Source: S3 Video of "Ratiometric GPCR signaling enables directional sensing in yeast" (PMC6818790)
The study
The authors image budding yeast (Saccharomyces cerevisiae) of the two mating types to learn how a cell uses pheromone from a partner to orient its polarity, and how the activity of the mating MAP kinases (Fus3 and Kss1) relates to polarity behaviour.

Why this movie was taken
It shows the MAPK sensor in cells growing without a mating partner or added pheromone, for comparison with mating cells. MATa cells (strain DLY22259) carry the sensor Ste7(1-33)-NLS-NLS-mCherry, a fluorescent probe designed to move from nucleus to cytoplasm when active MAPK phosphorylates it. The strain also carries Spa2-GFP, but the caption names only the sensor. One panel, a field of living cells on an agarose slab at 30°C, by spinning disk confocal. The frames are in inverted grey, so darker means more fluorescence; they are probably maximum projections of 15 planes 0.5 µm apart, as in the matching figure. One frame every 2 min for 150 min (76 frames). No clock or scale bar is printed.

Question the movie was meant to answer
How is the sensor distributed between nucleus and cytoplasm in proliferating cells, and does this change over the cell cycle?

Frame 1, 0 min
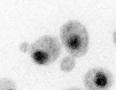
These are proliferating MATa yeast, and the probe reports a balance between nuclear import and loss to the cytoplasm. Two NLSs drive import of the sensor. The Ste7 fragment supplies a MAPK docking site, and from other work, phosphorylation beside the NLS by active Fus3 or Kss1 weakens import, so the probe shifts to the cytoplasm. Pheromone normally activates these kinases through its receptor, Gβγ and the Ste5 scaffold. With no partner or added pheromone here, the movie asks what basal activity, and the cell cycle itself, do to the sensor.

At the start the balance favours import: three cells each concentrate the sensor in a single nucleus above a weaker cytoplasmic pool, consistent with low MAPK activity. The cells are at different cycle stages. The left mother has a small bud, its upper-right neighbour carries a larger one, and the lower-right cell shows no clear bud. Both buds hold only dilute cytoplasmic sensor, so neither has received a nucleus, as expected before anaphase. The larger-budded mother has less nuclear contrast and more cytoplasmic signal than the others. That could reflect modest MAPK activity, cycle-dependent transport or cell-to-cell variation, and one frame cannot separate these. Yeast nuclei divide without dismantling their envelope, so compartments should remain readable through mitosis.

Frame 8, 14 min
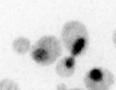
The large-budded mother has entered anaphase, and its sensor returns to the nucleus as it does so. Its nuclear signal weakens over the first minutes and recovers by 8 to 10 min as the nucleus nears the neck. A nuclear lobe enters the bud at 12 min and enlarges by 14 min, still joined to the mother lobe. Spindle elongation, aided by dynein, probably drives this. The mother's cytoplasm pales as both lobes brighten, so net import is more likely than compaction alone.

The left cell does the reverse: its nucleus steadily loses contrast as its bud grows. The unbudded cell stays strongly nuclear. The first mother's weak contrast therefore now looks cycle-linked. In other work with this sensor, S-phase cells were refractory to pheromone but G2/M cells still responded, more slowly (PMC4521377). MAPK activity is therefore an unlikely cause in the small-budded left cell and is less easily excluded in the large-budded one. Mitotic CDK may phosphorylate the sensor's MAPK-like sites, with Cdc14 reversing this in anaphase; the movie cannot test that.

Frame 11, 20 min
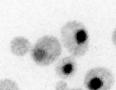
The anaphase cell finishes dividing its nucleus, and both daughters of that division inherit a fully import-competent compartment. The link between lobes thins to a faint taper at the neck by 16 min and is no longer visible at 18 min. The two nuclei then round up and move away from the neck, probably as the spindle reaches full length and then disassembles. The bud nucleus fills sharply between 14 and 16 min and stays intense while the cytoplasm around it pales. That speed points to continued import as well as delivery of nuclear contents through the neck. Septation itself is not labelled.

These cells are probably approaching G1, when falling CDK should again permit Ste5 signalling, yet both keep the sensor nuclear. Without pheromone, then, there is no sign of strong MAPK activity.

The left cell continues the opposite trend: its bud enlarges and its undivided nucleus fades further, though it still holds more than twice the cytoplasmic signal, supporting a partial pre-anaphase loss of nuclear sensor. The lower-right cell's nucleus shifts across the cell, briefly distorting, but retains its sensor, so movement alone does not cause loss.

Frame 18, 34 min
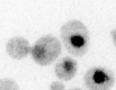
The new daughter and its mother now diverge: the daughter loses nuclear sensor, while the mother keeps a strong nuclear pool. The daughter's nucleus is intact and intense to 24 min, is still prominent at 28 min, then fades quickly by 32 to 34 min as its cytoplasm gains signal, so sensor is probably leaving the nucleus faster than it is imported. The daughter has enlarged but has no clear bud, suggesting G1 or early G1/S. Transient basal Fus3/Kss1 activity is possible, but rising G1 CDK acting on the probe could look similar. The 20 min conclusion that both division products stay nuclear therefore holds only for early G1, and loss is not confined to budded cells.

The left cell's bud keeps growing while its dim nucleus sits at the neck. A faint extension through the neck at 34 min may be the start of nuclear entry, but nuclear signal has not recovered. The lower-right nucleus moves and deforms, probably pulled by microtubules, yet stays full.

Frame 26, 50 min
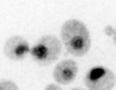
The left cell carries a sensor-depleted nucleus into its bud and restores import only afterwards. A dim lobe is in the bud by 36 min and both lobes stay pale to about 46 min; between 46 and 50 min both refill quickly as mother and bud cytoplasm clear, still tapering toward the neck. Refilling on both sides at once suggests a cell-wide switch. In the first division recovery began before nuclear entry, so crossing the neck is not the trigger; falling mitotic CDK activity with Cdc14 release is a plausible one.

The upper-right mother now follows her daughter: her cytoplasm gains sensor from about 36 min and her nucleus visibly empties from about 40 to 48 min, so their divergence was a delay of roughly 10 min. No distinct bud is evident on either cell, and the daughter stays depleted. Mothers usually pass Start before daughters, so this order sits awkwardly with G1 CDK alone; basal MAPK activity remains possible. The lower-right nucleus deforms yet stays full.

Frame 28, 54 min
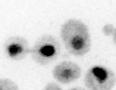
The left cell completes most of its nuclear separation while import is already strong, so sensor recovery precedes the end of nuclear division. The two lobes pull away from the neck toward opposite ends of mother and bud, and by 54 min only a faint thread joins them, probably stretched nuclear envelope around the elongated spindle. Both lobes round up and intensify as both cytoplasms clear, which compaction alone would not explain. This repeats the first division, strengthening the case for a mitotic-exit switch, such as falling mitotic CDK activity with Cdc14 reversing phosphorylation.

The earlier daughter, below the upper-right mother, loses still more nuclear contrast and becomes wider, but growth, reorientation or an early bud could each explain that shape. The mother holds a reduced nuclear pool, with little further net loss. The lower-right nucleus reorients within minutes and stays full. With all these cells on the same slab, their opposite states favour control by each cell's own cycle or history over a shared external cue.

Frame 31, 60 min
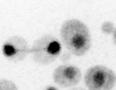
The lower-right cell, nuclear since the start, now abruptly exports its sensor: its nucleus loses much of its signal between 54 and 58 min while its cytoplasm fills, so the probe is redistributing rather than being destroyed. A clear nuclear remnant persists at 60 min. The switch takes only minutes after a long nuclear phase, and no bud is visible, though part of the cell lies outside the field. This is the third loss in an apparently unbudded cell, which fits a change near Start, such as rising G1 CDK acting on the probe; a transient of basal MAPK activity would look the same.

The left cell keeps both nuclei full as they reach opposite ends of mother and bud. The thread between them lengthens and persists at 60 min, so the nuclear envelope is probably not yet severed and the spindle still extended.

A small, faint body emerges beside the upper-right mother, near her daughter. It is probably a new bud, most likely the mother's, which would place her sensor loss before or around bud emergence.

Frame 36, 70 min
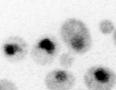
The left pair leaves anaphase: the thread between its nuclei fades by 64 min and is gone by 66 min. Both nuclei recoil from the cell ends, probably as the spindle disassembles and the stretched envelope is severed. Each briefly forms a lobe that has largely retracted by 70 min. In the bud half it points toward the neck, perhaps trailing envelope or nucleolus; in the mother it points away, perhaps pulled by cytoplasmic microtubules. Both nuclei stay full, so import survives this remodelling, as in the first division.

The lower-right cell reverses its sensor loss: nuclear signal stays low to about 64 min, then climbs strongly by 70 min without visible nuclear division. This weakens my 60 min reading of a change at Start. A brief MAPK pulse, or a pre-anaphase dip with a bud outside the field, could explain it.

The upper-right mother's presumed bud grows as her nucleus fades further, linking sensor loss to the budded phase. Her daughter shifts away, perhaps pushed, and stays depleted.

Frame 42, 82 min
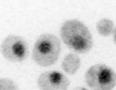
The newly divided left pair is easing out of its post-mitotic import peak. Mother and daughter nuclei retract their lobes and become rounder by about 80 min, losing intensity gradually as both cytoplasms gain sensor, so the probe is probably redistributing rather than simply bleaching. Both nuclei remain well above cytoplasmic level. This partial, parallel shift may be import settling as Cdc14 activity ends, or the start of the G1 loss seen after the first division.

The earlier daughter, below the upper-right mother, does the opposite on a smaller scale: after a long depleted phase her nucleus partly refills, most clearly from 78 to 82 min, from about three to four times cytoplasmic level, without visible nuclear division. Like the lower-right cell's recovery, this suggests loss is reversible. Recovery before anaphase would fit, with a bud hidden beyond the field edge; a fluctuation in basal MAPK activity remains possible.

The upper-right mother's presumed bud keeps enlarging and holds only diffuse sensor. Her dim nucleus lies toward that bud without sustained recovery, consistent with pre-anaphase depletion.

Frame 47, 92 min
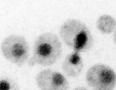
The upper-right mother begins another anaphase and resets her sensor as in earlier divisions. Her nucleus is still dim at 86 min, regains signal by 88 min as a faint extension reaches the neck, and has a lobe in the bud by 90 min. By 92 min both joined lobes are intense while mother and bud cytoplasm have paled, pointing to renewed import. This confirms the bud is hers. Her nuclear entries, about 12 and 90 min, give a cycle near 78 min; falling mitotic CDK and Cdc14 remain plausible drivers.

The newly divided left pair diverges: the leftmost cell loses much of its nuclear signal by 86 to 88 min while its partner stays nuclear. A faint probable bud appears between them, seemingly on the still-nuclear partner. If so, sensor loss need not precede budding.

The lower-right cell and the earlier daughter also lose nuclear sensor again, gradually. Their recoveries were therefore transient, as after mitosis, but their divisions remain unseen.

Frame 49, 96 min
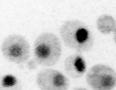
The upper-right mother completes most of her second nuclear division as both halves keep importing sensor. At 92 min a short bridge joins the lobes; by 94 min it has thinned to a faint strand and the mother lobe only tapers toward the neck. By 96 min her nucleus has rounded up, while the bud's has enlarged, filled and moved deeper. Both cytoplasms pale, so this is not just nuclear contents passing into the bud. A trace of the strand remains at the neck at 96 min, so the two nuclei probably still share a thin connection, as the left pair did in late anaphase.

The still-nuclear partner in the left pair now begins to lose nuclear sensor as the faint bud beside it becomes more distinct. If that bud is its own, its loss follows bud emergence, consistent with rising CDK activity acting on the probe. The lower-right cell also depletes further as its cytoplasm gains signal, while the earlier daughter barely changes. At the lower-left edge, an intense nucleus in very pale cytoplasm moves fully into view. This resembles the mitotic-exit state, but any division happened outside the field.

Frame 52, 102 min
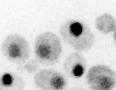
The upper-right mother completes late anaphase with import fully on. Her nucleus travels toward the end of the cell farthest from the neck while the bud's moves deeper, fitting pushing by an elongating spindle with dynein pulling from the cortex. At 98 min a short tail and faint strand run from her nucleus toward the neck; by 100 to 102 min little more than a taper remains. A thin nuclear connection therefore probably lasted until at least 98 min. Both nuclei stay intense in pale cytoplasm.

The partner in the left pair keeps losing nuclear sensor, especially by 102 min, as the presumed bud beside it enlarges. This supports depletion after bud emergence, though the bud's parent is still uncertain. The leftmost cell and earlier daughter show no sustained change. The lower-right nucleus remains depleted, while the lower-left one stays full, again showing unsynchronised states on one slab.

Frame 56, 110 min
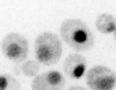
The upper-right mother leaves anaphase: between 104 and 110 min her nucleus comes back from the far end of the cell toward the middle, rounding up as its taper disappears. The spindle has probably disassembled, releasing the outward push. Her nucleus and her daughter's both stay full, and the daughter's elongates by 108 to 110 min without losing sensor. As in the earlier divisions, import outlasts spindle elongation, so the state probably reflects low CDK activity in early G1 rather than anaphase movement itself.

At the right edge, a cell with only diffuse sensor gains a distinct nuclear lobe by 110 min, on the side facing a neighbour mostly outside the field. It is probably a bud receiving its nucleus, but focus or nuclear rotation could also explain this.

The presumed bud between the left pair keeps enlarging while both cells stay depleted, the right-hand partner fading slightly further. The earlier daughter's nucleus moves across its cell with no clear recovery.

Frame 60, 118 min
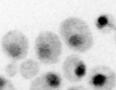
The upper-right mother abruptly leaves her post-mitotic import phase: her nucleus starts to fade at 112 min and is pale by 114 to 118 min as her cytoplasm gains sensor. Her newest daughter stays strongly nuclear. Mother-first loss, about 24 min after nuclear entry, fits mothers reaching Start earlier and G1 CDK acting on the probe, but reverses the order after the first division; basal MAPK activity remains possible.

The right-edge cell is a bud receiving its nucleus: the lobe intensifies, moves inward by 114 min and trails a thin strand as the cytoplasm clears. The lower-right cell also divides its nucleus. After a long depletion, its nucleus stretches across the cell toward the field edge at 112 min, and by 118 min it has refilled and rounded up, with a thin strand still running to the edge. Its bud evidently lies outside the field. Entry and refilling coincide here, as in the upper-right mother.

The earlier daughter refills more modestly while her nucleus stays undivided, so this is not an anaphase reset.

A second small bud becomes distinct below the left pair, whose nuclei stay depleted; its parent is uncertain.

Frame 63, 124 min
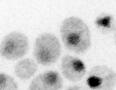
The newest daughter eases down from her post-mitotic import peak but remains clearly nuclear: by 122 to 124 min her nucleus has weakened to about four times cytoplasmic level. Her mother's nucleus, which emptied abruptly, stays pale with little further change. A partial decline in the daughter beside a deeper loss in the mother fits an earlier mother Start and G1 CDK acting on the probe, but basal MAPK activity would look similar. The earlier daughter, just below, reaches a brief peak at 120 min and then loses nuclear sensor again by 124 min, still without dividing. The lower-left cell also continues to deplete.

Two other cells complete late anaphase with import still on. The strand from the right-edge bud's nucleus is clear to 120 min and largely gone by 122 min. That from the lower-right nucleus thins but is still faintly traceable at 124 min, so its spindle and shared envelope may persist longer. The right-edge nucleus then becomes angular, as the left pair's did after spindle release; the lower-right one stays intense.

The small bud below the left pair disappears from view by 122 min as the leftmost cell's nucleus shifts sideways. That cell has probably rotated, hiding its own bud. Both left nuclei fade further.

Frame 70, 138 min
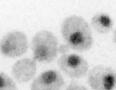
The upper-right mother appears to start another budding cycle, having shifted sensor to the cytoplasm well before a bud is visible. A small, faint body becomes distinct beside her by 132 to 134 min and grows to 138 min, about 20 min after her nuclear loss began. It is probably her bud, since her earlier loss led a bud by a similar delay. This fits sensor phosphorylation beginning near Start as G1 CDK rises, though basal MAPK activity remains possible. Her nucleus keeps a substantial pool and even regains a little, so depletion is partial and uneven. Her newest daughter's nucleus moves toward the new bud's side and weakens only slightly.

The lower-right nucleus stays intense to 132 min, then crosses the cell, elongates and pales; the right-edge bud's nucleus rounds up and dims more gradually. Both are probably leaving the post-mitotic import peak.

In the left pair, the right-hand partner's dim nucleus tapers toward the enlarging bud by 138 min, supporting its parentage. Any nuclear refilling there is slight.

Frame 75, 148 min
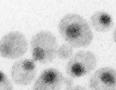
The right-hand partner of the left pair enters anaphase, settling the parentage of the bud below it. A faint nuclear spot enters the bud by about 140 to 142 min, lengthens along its edge by 144 min, and becomes distinct at 146 to 148 min as the partner's own nucleus sharpens near the neck. Both stay dim at first and refill together, as in the left cell's earlier division, fitting a shared mitotic-exit switch. The leftmost cell stays depleted, so the reset belongs to the dividing cell.

The upper-right mother loses more nuclear sensor from about 142 min as the presumed bud beside her enlarges, so her slight regain was temporary. Her newest daughter shifts and probably rotates, perhaps pushed by that bud, but her nucleus keeps about four times cytoplasmic level, almost an hour after it entered the bud. The earlier daughter regains nuclear sensor again, her nucleus still single and round, another recovery not tied to a visible division. The lower-right nucleus moves inward and pales as its cytoplasm gains sensor, continuing its post-mitotic decline.

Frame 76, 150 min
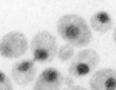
The right-hand partner of the left pair keeps importing sensor as anaphase proceeds. Its own nucleus intensifies markedly within 2 min, and the bud's nucleus moves away from the neck and stretches back toward it. Both taper to a short bridge through the neck, so they still share one envelope, probably around an elongating spindle. The leftmost cell stays depleted, so the reset is again confined to the dividing cell.

The newest daughter's nucleus stays intense in pale cytoplasm, while its mother's fades slightly further beside her growing bud. The lower-right nucleus moves outward without clear further loss.

Over the movie, then, the sensor cycles without pheromone: import is strongest from anaphase into early G1, then declines, often around budding. CDK phosphorylating the probe, reversed at mitotic exit, could account for much of this, but nothing here reports CDK or MAPK directly. The recoveries without division and the variable timing leave room for basal MAPK activity or other changes in import, so modest cytoplasmic sensor alone cannot prove a pheromone response.

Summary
The two NLSs import the sensor into the nucleus, and phosphorylation there is known to weaken import. Without a partner or added pheromone, the cells repeatedly shifted this balance, each on its own schedule. The upper-right mother refilled her nucleus around nuclear entry into the bud (about 12 min), lost sensor from about 36 to 48 min, budded by about 60 min and refilled again at 88-92 min. She lost sensor again from 112 min and had a new presumed bud by 132-134 min. The left mother ran a slower cycle: her nucleus entered the bud at about 36 and 140 min, with refilling at 46-50 and 146-150 min. The lower-right cell refilled as its nucleus stretched in anaphase at 112-118 min. Where both halves were in view, mother and bud nuclei refilled together while both cytoplasms paled, indicating renewed import. Import outlasted spindle elongation and then declined. G1/S and mitotic CDK phosphorylating the probe, with Cdc14 reversing this at mitotic exit, is a plausible mechanism, but neither was imaged. In other work, the nuclear levels of this sensor and of a version that cannot dock MAPK correlated across unstimulated cells (PMC4521377), so much resting variation need not reflect MAPK activity.

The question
The sensor is usually nuclear-enriched in proliferating cells, but the degree changes over the cycle. Enrichment is strongest from anaphase into the unbudded phase, with nuclei about five or more times brighter than cytoplasm (54, 98 min; clipping hides the true peak). It is weakest, about two-fold, in many budded, pre-anaphase cells (40 min; left pair at 124 min). Loss can begin before a bud is visible. In the paper's mating movie, by contrast, enrichment almost disappears before fusion, so the dips here are mostly shallower. The movie answers clearly that the distribution varies with the cycle, and only partly when it switches in G1, because few cells are followed and no G1 marker is shown. It does not show whether MAPK or CDK drives the change. Modest cytoplasmic sensor is therefore not proof of pheromone signalling.

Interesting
1. Two cells regained nuclear sensor without visible nuclear division. The lower-right cell did so by 70 min, about 40 min before its anaphase. The earlier daughter did so partly at 82 min, again at about 120 min and from about 138 min, with no division seen. Fluctuating basal MAPK activity or import capacity could cause this. Confidence is moderate that it happened and low as to cause, because both cells lie near the field edge. Test: follow a non-docking probe in the same cells, or image *fus3 kss1* or *ste5* mutants.

2. Daughters lost sensor before their mothers after two of the three divisions followed, although daughters usually pass Start later. After the third, the daughter stayed clearly nuclear for about an hour. Loss may therefore not simply mark Start. The order is fairly clear, its meaning uncertain. Test: add a Whi5 reporter and analyse many pairs.

3. Refilling began before or around nuclear entry in both of the upper-right mother's divisions, but about 6-12 min after it in both of the left mother's. Nuclear migration and the import switch may be separable. Confidence is moderate, from two cells. Test: image spindle poles and Cdc14 release, with and without dynein.

